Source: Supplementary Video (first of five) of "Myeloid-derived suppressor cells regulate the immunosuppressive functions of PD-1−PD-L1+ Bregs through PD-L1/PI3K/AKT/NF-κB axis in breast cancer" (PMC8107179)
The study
The authors coculture MDSCs from the spleens of BALB/c mice bearing 4T1 mammary tumours with B cells from normal mouse spleens, and test whether PD-1 and PD-L1 take part in the interaction between the two cell types.

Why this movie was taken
It belongs to a live-imaging set comparing cocultures in which MDSCs received PD-1 siRNA or B cells received PD-L1 siRNA with control cocultures. Which condition this file shows is not stated. B cells were labelled with the dye CFSE (presumably the green signal); no label is described for MDSCs, so they should be among the unlabelled cells seen in the grey background image. The cells were stimulated with LPS and anti-CD40 in a glass-bottom dish. Single panel, ×20 magnification. The methods state recording for 24 h, but the frames shown have no clock or scale bar, and the interval and the time span of this file are not given. The arrow in the first frame is a mouse cursor.

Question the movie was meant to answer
Do B cells and MDSCs come into contact in this coculture, and how often?

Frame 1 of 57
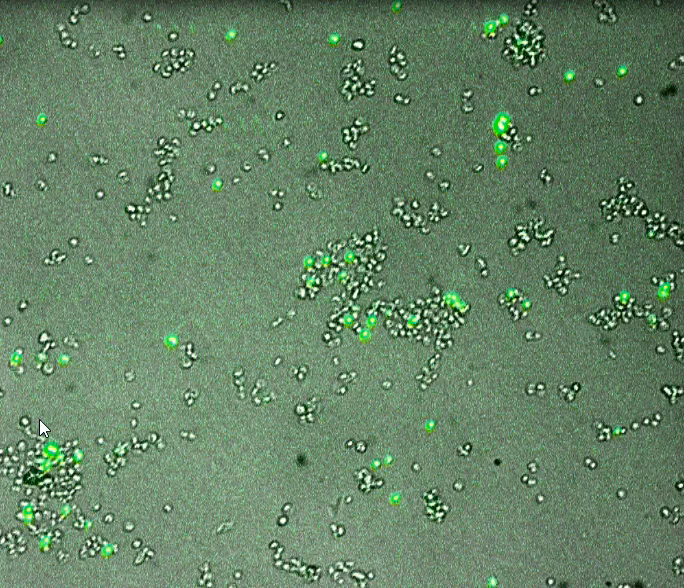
This coculture brings together two spleen populations: B cells from healthy mice, presumably the CFSE-bright cells, and MDSCs from tumour-bearing mice, which should be among the unlabelled cells. MDSCs are immature myeloid cells that expand in tumour-bearing hosts and, in other work, restrain lymphocytes through arginase, reactive oxygen and nitrogen species, and checkpoint ligands. LPS (through TLR4) and anti-CD40 (mimicking T-cell help) activate B cells, and LPS can also act on myeloid cells. PD-1 on one cell can bind PD-L1 on another only where their membranes touch, so the experiment asks whether silencing PD-1 in MDSCs or PD-L1 in B cells alters their contacts. Which condition this is remains unknown.

The cells are already unevenly gathered: unlabelled round cells far outnumber CFSE-positive ones and form short chains, small clumps and a few large aggregates. Some B cells sit alone, a few lie beside other B cells, and many lie within or at the margins of unlabelled clusters, so possible B cell–MDSC contacts exist from the start. Adhesion molecules such as LFA-1 and ICAM-1 probably help hold such clusters, but settling and clumping could also produce them. One frame shows proximity, not binding; lasting or repeated contact must be judged over time.

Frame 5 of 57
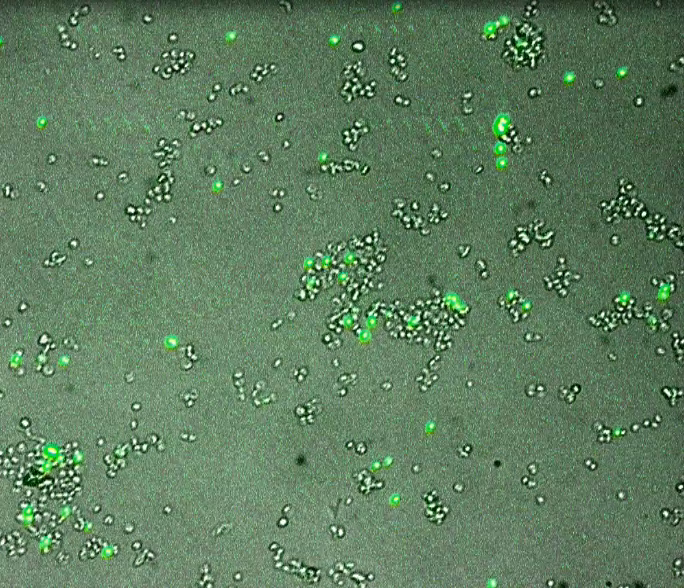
Neither population visibly rearranged over this interval. The CFSE-bright B cells keep the same neighbours: those at the margins of unlabelled clusters are still there, the solitary ones remain alone, and no B cell clearly joins or leaves a possible MDSC. The whole field shifts very slightly together, which is stage or focus drift rather than migration.

This persistence is weak evidence for adhesion, because isolated B cells with nothing to hold them stay just as still as those in clusters. In other work, motile B cells crawl several micrometres per minute on a suitable adhesive, chemokine-bearing surface. These cells may therefore be settled and poorly motile on the glass, or the frames may simply be too close in time; the unknown interval prevents a choice. The loose cells also show no sign of being carried by currents, so later relative movement would be more informative about active encounters.

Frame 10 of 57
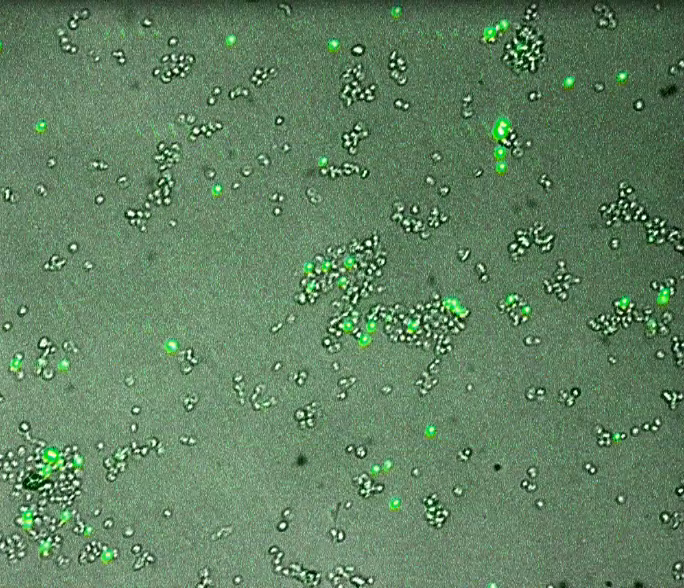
Contacts between B cells and possible MDSCs still neither form nor break, but one unlabelled cell stirs. The chain of CFSE-positive cells, with its very bright top member touching a small unlabelled clump, keeps the same spacing and partners. The B cells in the large central aggregates do too, and the solitary B cells stay alone. The whole field slides together by less than half a cell diameter, so this is drift rather than crawling.

The exception sits in the notch between the two central aggregates, where an unlabelled cell shifts and changes its refractile outline while its neighbours stay put. It is probably a loosely held cell rolling or rocking in place; active shape change is possible. It is not clearly touching a B cell, so it adds no encounter. Elsewhere contacts persist, but solitary cells hold their places equally well, so low motility explains this as readily as specific adhesion.

CFSE attaches covalently to proteins inside the cell and is halved at each division. No labelled cell visibly splits or loses its dye, so neither proliferation nor lysis of B cells is evident. In other work, LPS-stimulated mouse splenic B cells show no detectable dye dilution at 24 h but clear dilution by 48 h (PMC12139899), so an unchanged count is no evidence of suppression by MDSCs.

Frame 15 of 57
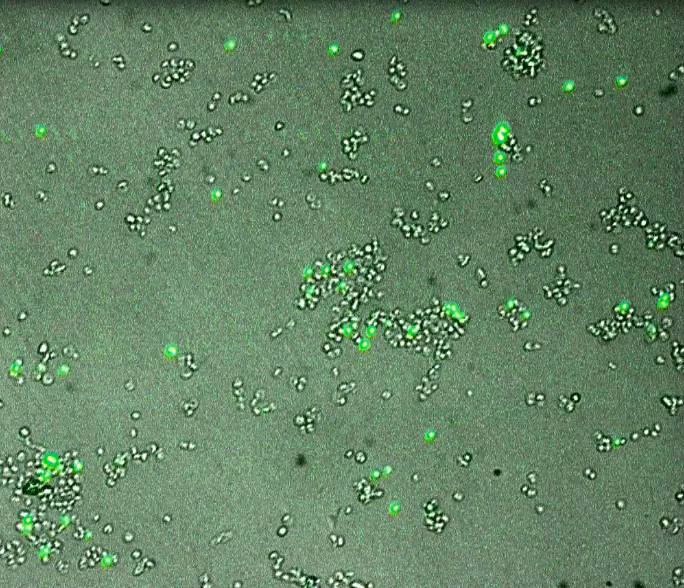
The interval's one clear cell event belongs to an unlabelled cell: a bright, unlabelled cell lying just outside the small group of labelled and unlabelled cells near the debris-bearing aggregate loses a short, blunt side lobe in a single step and becomes a smooth oval. Its neighbours, including the rod-like unlabelled cell between it and the nearest B cell, do not move. It has probably retracted a protrusion, which would mean that at least some unlabelled cells are alive and can change shape; a small adherent body coming loose or slipping beneath it would look the same. The cell gains or loses no B-cell neighbour, and without a marker it cannot be called an MDSC.

Otherwise the B cells and possible MDSCs keep the partners they had. The two B cells in the small clump beside the central aggregates stay at its edge, the B cell at the end of an unlabelled chain stays attached or adjacent, and solitary B cells approach no neighbour.

The CFSE-positive cells stay round, without the elongated front and trailing uropod that crawling lymphocytes show in other work, though fine protrusions could be missed at this magnification. LPS and anti-CD40 often drive B cells to gather into compact clusters over hours, but no such gathering appears here. Stillness does not mean silence: PD-1 and PD-L1 could engage wherever membranes already touch, but this movie carries no readout of that signalling.

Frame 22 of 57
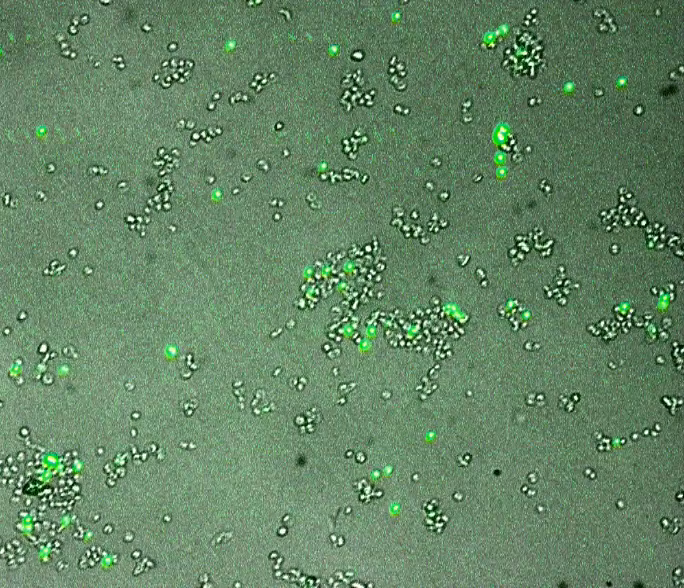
The coculture remains almost static, and the most informative cells are those that could meet but do not. The solitary CFSE-bright B cell beside a small unlabelled clump does not move toward it, and the clump does not extend toward the B cell. A small, pale body lies in the gap between them, so they may already be linked by a fragment, vesicle or short process, and this pair is uncertain rather than clearly apart. The B cells at the edges of the central aggregates also keep their places. Neither attraction nor detachment is visible.

Even without crawling, a lymphocyte-sized cell resting unattached on glass should wander by about its own diameter in roughly ten minutes through Brownian motion alone. Nearly all cells here, isolated or clustered, hold their places relative to one another to within about two hundredths of a cell diameter, which free diffusion should exceed within about a second. Probably most cells therefore stick to the glass or to one another, since even a short recording would show free ones jittering. The contacts seen here mostly reflect how the cells landed and clumped, so their number says little yet about PD-1 or PD-L1.

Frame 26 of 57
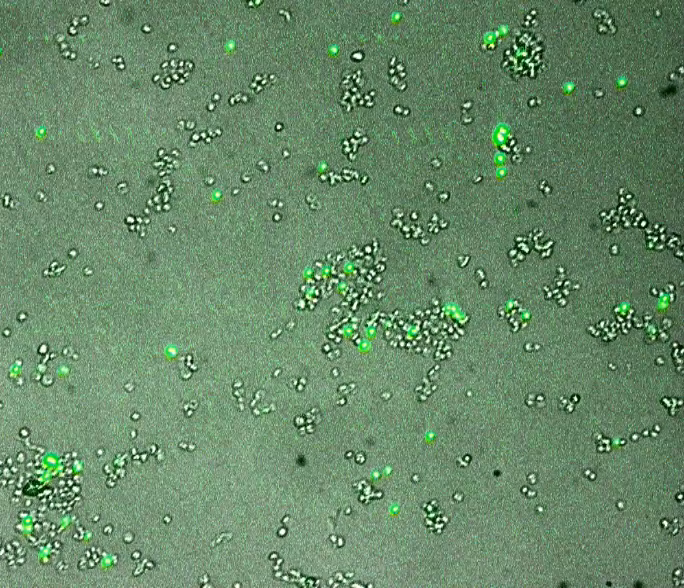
The coculture stays static again: no B cell visibly gains or loses an unlabelled neighbour, so nearly halfway through the file the observed rate of new contacts is still zero. The solitary B cell remains just short of its neighbouring clump, and the B cells along the edge of the central aggregate keep the same spacing.

The possible MDSCs are equally inactive. In other work, 4T1 tumours expand mostly granulocytic, neutrophil-like MDSCs, and such cells can polarise and crawl several micrometres per minute on adhesive surfaces. Here the unlabelled cells neither spread, elongate nor reach toward B cells, including those right beside one. Probably they are poorly motile under these conditions, or little time has passed; because they carry no marker, some may also be unlabelled B cells or other splenocytes. Persistent adjacency could still allow PD-1–PD-L1 binding, but nothing here shows that either population sought the other.

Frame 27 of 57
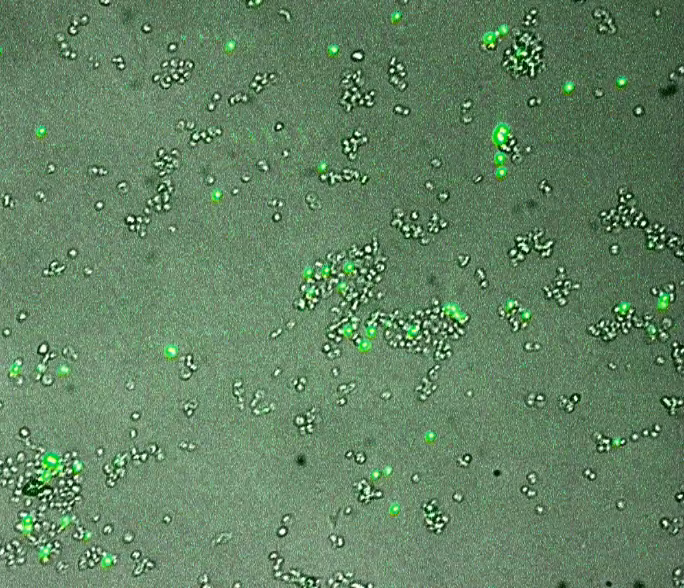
The coculture did not visibly change in this single step: every CFSE-bright B cell keeps its neighbours, and the solitary B cell still sits just short of the small unlabelled clump beside it. The unlabelled chains, which may include MDSCs, also keep their shape cell by cell, so they are neither tightening into compact clusters nor shedding members. One step between adjacent frames is too short to add much to the case for adhesion or for poor motility.

The labelled cells keep their dye and round outline, with no sign of lysis. Faint signal streaks on the cell-free glass jump position between the two frames, as detector interference would, so they should not be read as leaked CFSE or B-cell fragments. The count of new B cell–MDSC contacts remains zero.

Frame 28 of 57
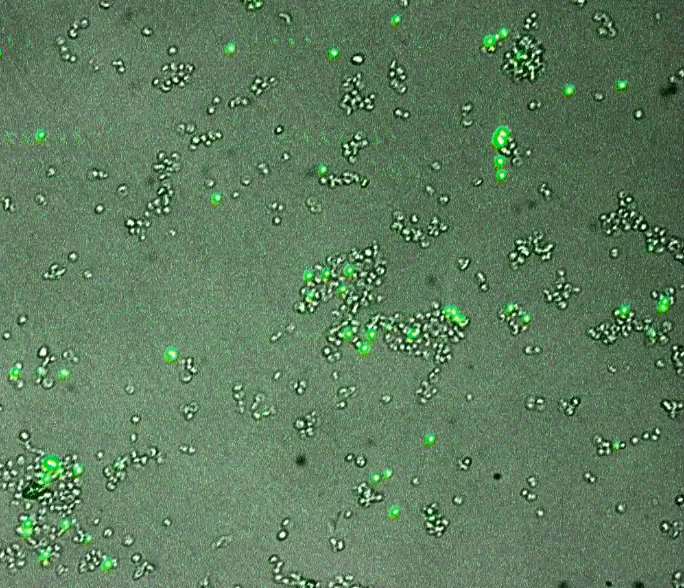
No contact between a B cell and a possible MDSC forms or breaks in this step. The whole field shifts by about a third of a cell diameter, and CFSE-bright and unlabelled cells, solitary or clustered, move the same way by the same amount. That is the dish or stage moving, since cells crawling on their own would head in different directions.

Once this shift is discounted, the B cell at the end of the unlabelled chain still sits against the same end cell, and the B cells along the central aggregates keep their spacing. No loose cell visibly lags or rolls out of place during the shift, which fits cells resting firmly on the glass, though so small a movement is a weak test of adhesion. Both populations therefore still look passive, and the contacts present are inherited from earlier settling or clumping. Any PD-1–PD-L1 binding within them remains invisible here.

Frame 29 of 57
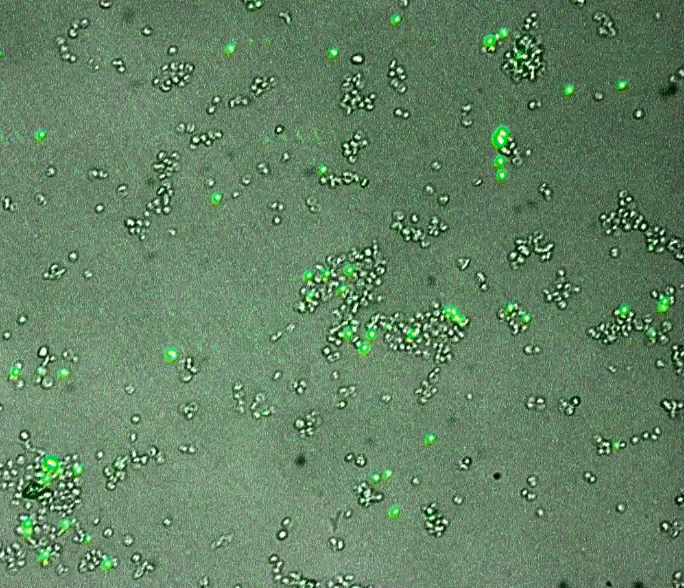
The coculture did not visibly change in this step. The field shift of the previous step has stopped, and the cells neither rebound nor keep sliding. The CFSE-bright B cell beside the small unlabelled clump still does not close its gap, and the B cells in the aggregate around the dark debris keep the same unlabelled neighbours, so no new contact with a possible MDSC is added.

Labelled cells differ widely in CFSE brightness, with some dim ones lying among unlabelled cells. In other work, stepwise dimming marks division, but no cell here is seen to split or fade. The spread more likely reflects uneven dye loading, cell size or focus, and the brightest, largest spots may be several B cells stuck together. Some contacts may therefore involve more than one B cell, or dim B cells that are easily overlooked, which makes counting them by eye uncertain.

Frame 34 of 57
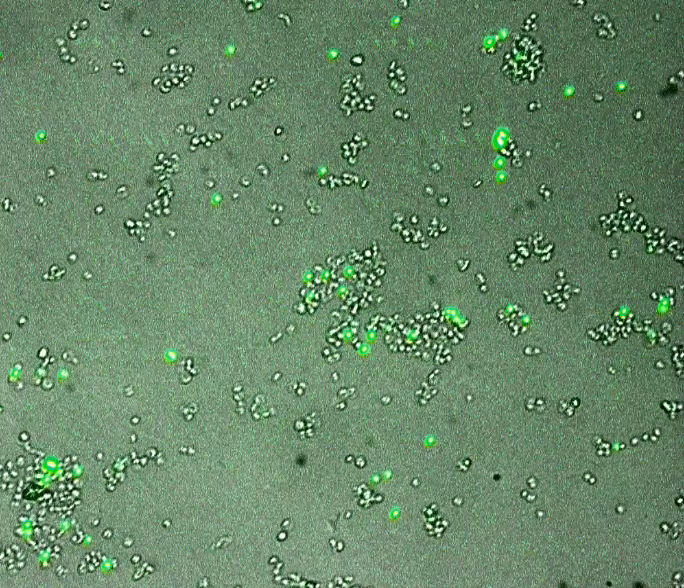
The coculture still shows no cell-driven change over these five steps: no CFSE-bright B cell gains or loses an unlabelled neighbour. The isolated B cell near the long unlabelled cluster keeps the same distance from the small single cells around it, and the B cell at the end of the short unlabelled chain stays in place. The whole field moves down together very slightly, which is drift.

The unlabelled singles and pairs around that isolated B cell do not merge either, so clumping has stalled among possible MDSCs as well as between the two populations. With unlabelled cells so abundant, a B cell landing at random would often end up beside one. The number of standing contacts therefore partly reflects cell density and mixing ratio, and cannot by itself indicate PD-1–PD-L1-dependent attraction. New encounters would be more telling, and none has yet been seen.

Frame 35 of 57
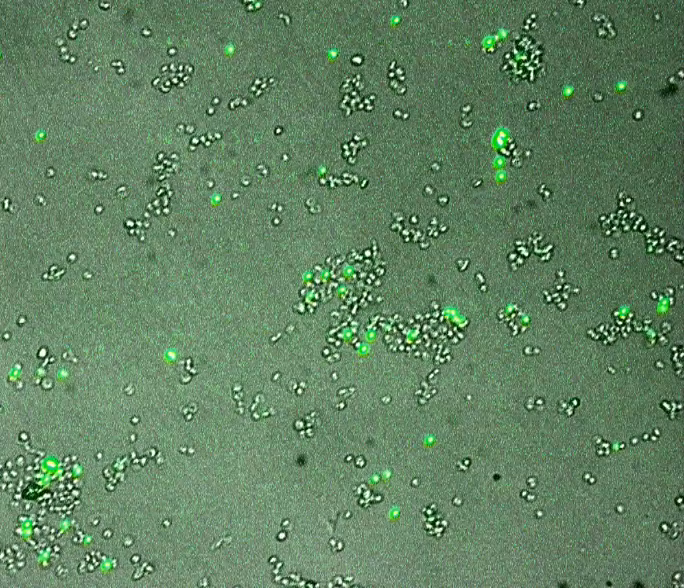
The coculture did not visibly change in this step. The solitary CFSE-bright B cell still stops just short of the small unlabelled clump, the B cell at the end of the unlabelled chain keeps its neighbour, and those in the central aggregate hold their spacing, so there is still no new contact with a possible MDSC.

The short, rod-like unlabelled object beside the central aggregates, either two touching cells or one elongated cell, also keeps its angle. Free pairs resting on glass should slowly rotate through Brownian motion, so a fixed angle would suggest attachment to the surface, but one step of unknown length is weak evidence. If the cells are stuck, B cells and MDSCs would have little chance to meet whatever their PD-1 or PD-L1 levels, and this field would test the persistence of existing contacts better than the formation of new ones.

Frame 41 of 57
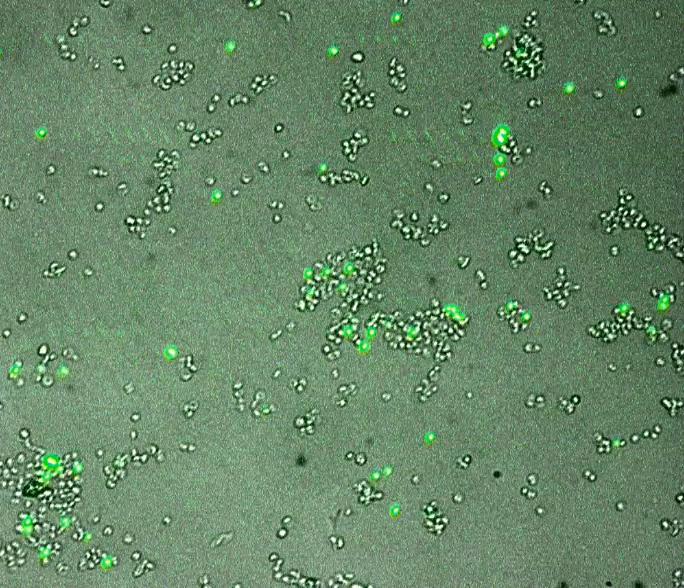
The coculture gains no B cell–MDSC contact over these six steps: no CFSE-bright B cell visibly gains or loses an unlabelled neighbour. The field first drifts a little further and then turns back, by up to about two thirds of a cell diameter, carrying all cells together; none is left behind or displaced by the reversal, which again fits cells fixed to the glass or to each other. The chain of labelled cells beside a small unlabelled clump keeps its spacing, and both B cells in the small clump next to the central aggregates stay at its edge.

The unlabelled clusters, which may contain MDSCs, keep their open, branched outlines. Cells that adhere strongly while still moving usually round up into compact clusters, so these have probably stuck where they met without rearranging.

B cells activated by LPS and anti-CD40 typically enlarge into blasts over about a day; no enlargement is evident here, although CFSE glare limits size estimates. A faint signal on one small unlabelled clump is no stronger than the detector flicker, so I do not count it as a newly arrived B cell.

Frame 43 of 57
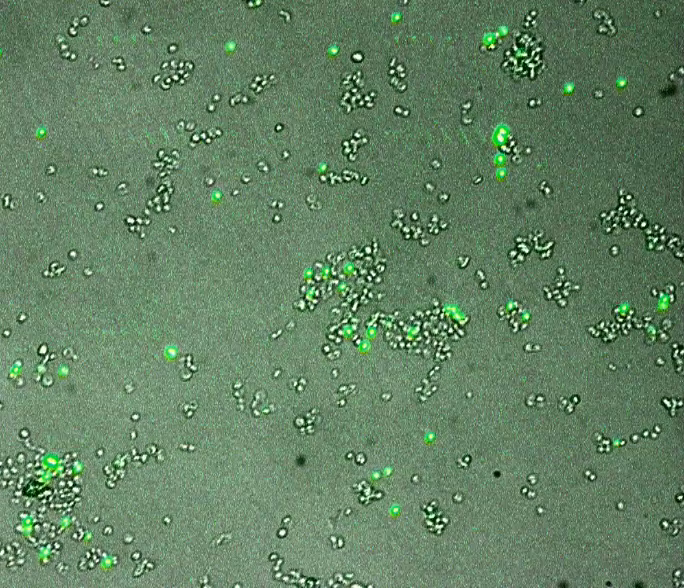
The coculture did not visibly change over these two steps: no CFSE-bright B cell gains or loses an unlabelled neighbour. The isolated B cell near the long unlabelled cluster keeps its spacing from the surrounding single cells, and the larger labelled cell below it still has not reached its neighbouring small clump.

The faint signal on one small unlabelled clump in the previous frame has faded, which supports reading it as flicker rather than a B cell arriving or losing its dye.

No new cell drops into focus on the open glass, and none lifts off. Lymphocyte-sized cells usually sink through a few millimetres of medium within tens of minutes, so settling was probably largely complete before recording began. With neither fresh landings nor crawling to bring cells together, B cells and possible MDSCs have no visible route to new contacts here, whatever their PD-1 or PD-L1 levels.

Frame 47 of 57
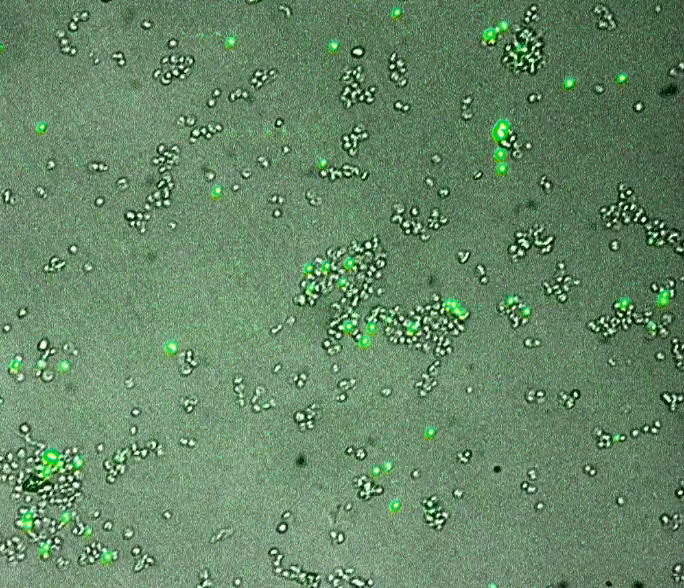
The coculture still makes no new B cell–MDSC contacts, but an unlabelled cluster rearranges slightly. The outermost, elongated member of one small cluster abruptly resolves into two rounded bodies in a single step, while the rest of the cluster stays put. It was probably a tightly apposed pair that rolled or separated a little; a shape change in one cell or a late division cannot be excluded, though no slow constriction precedes it. No B cell lies beside it, so this is not an encounter.

All cells, solitary or clustered, also shift together by less than a cell diameter, mostly in the last two steps, so this is drift rather than crawling. The B-cell chain beside its small unlabelled clump keeps its spacing through the shift, as do the paired B cells in the clump next to the central aggregates. A CFSE signal at the lower edge of the field belongs to a B cell that was visible there early on, drifted out of view, and now returns; it was not recruited.

A thin, unlabelled strand runs from a single unlabelled cell to the aggregate holding the dark debris, as it has from the start. A cell process is possible, but neither end moves toward the other, so a fibre or DNA from dead cells is as likely. Without a DNA or membrane marker it cannot be identified, and because no B cell is clearly involved, it does not count as an encounter.

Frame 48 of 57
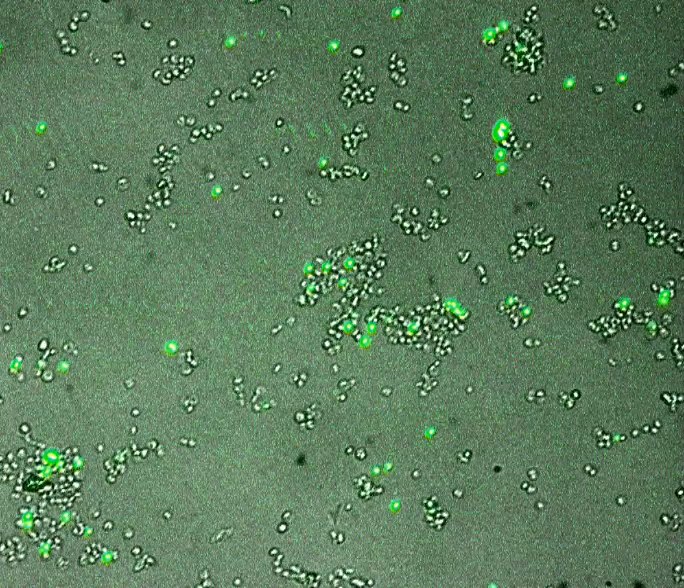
The coculture did not visibly change in this step. The drift of the previous frames has stopped, and no CFSE-bright B cell gains or loses a neighbour. The two labelled cells beside a small unlabelled clump below the central aggregates stay next to each other and just off its edge, while the solitary B cell nearby comes no closer to it. The count of new contacts with possible MDSCs is still zero.

A dim CFSE signal within a small, loose unlabelled group left of that clump holds its place in both frames, unlike the streaks on bare glass. It is probably a weakly loaded or out-of-focus B cell, and if so it marks another standing contact that is easily missed by eye, not a new one.

The thin strand near the debris-bearing aggregate also persists, without shortening or drawing its single cell inward, which gives no support to an actively pulling cell process.

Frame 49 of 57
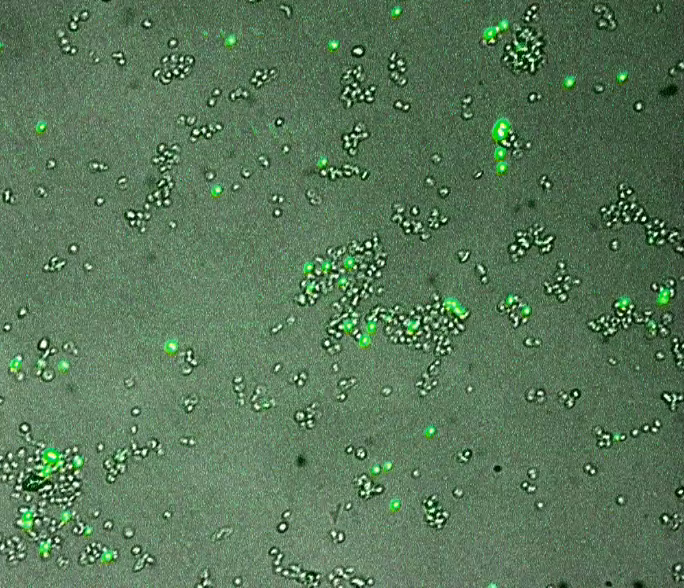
The coculture did not visibly change in this step, and the count of new B cell–MDSC contacts remains zero. The CFSE-bright B cell beside the small unlabelled clump keeps its gap. The B cell surrounded by loose single cells touches none of them, and the three labelled cells grouped near the debris-bearing aggregate keep their unlabelled neighbours.

The unlabelled cells are not uniform: most are bright and refractile, but a few singles look paler, with uneven interiors. These could be a different splenic cell type, cells lying slightly out of focus, or dying cells, which often lose refractility. One pale single looks a little different inside from the previous frame, but the difference is within image noise, and no cell visibly swells, blebs or bursts. Without an MDSC or viability marker, touching an unlabelled cell is not proof of touching a live MDSC.

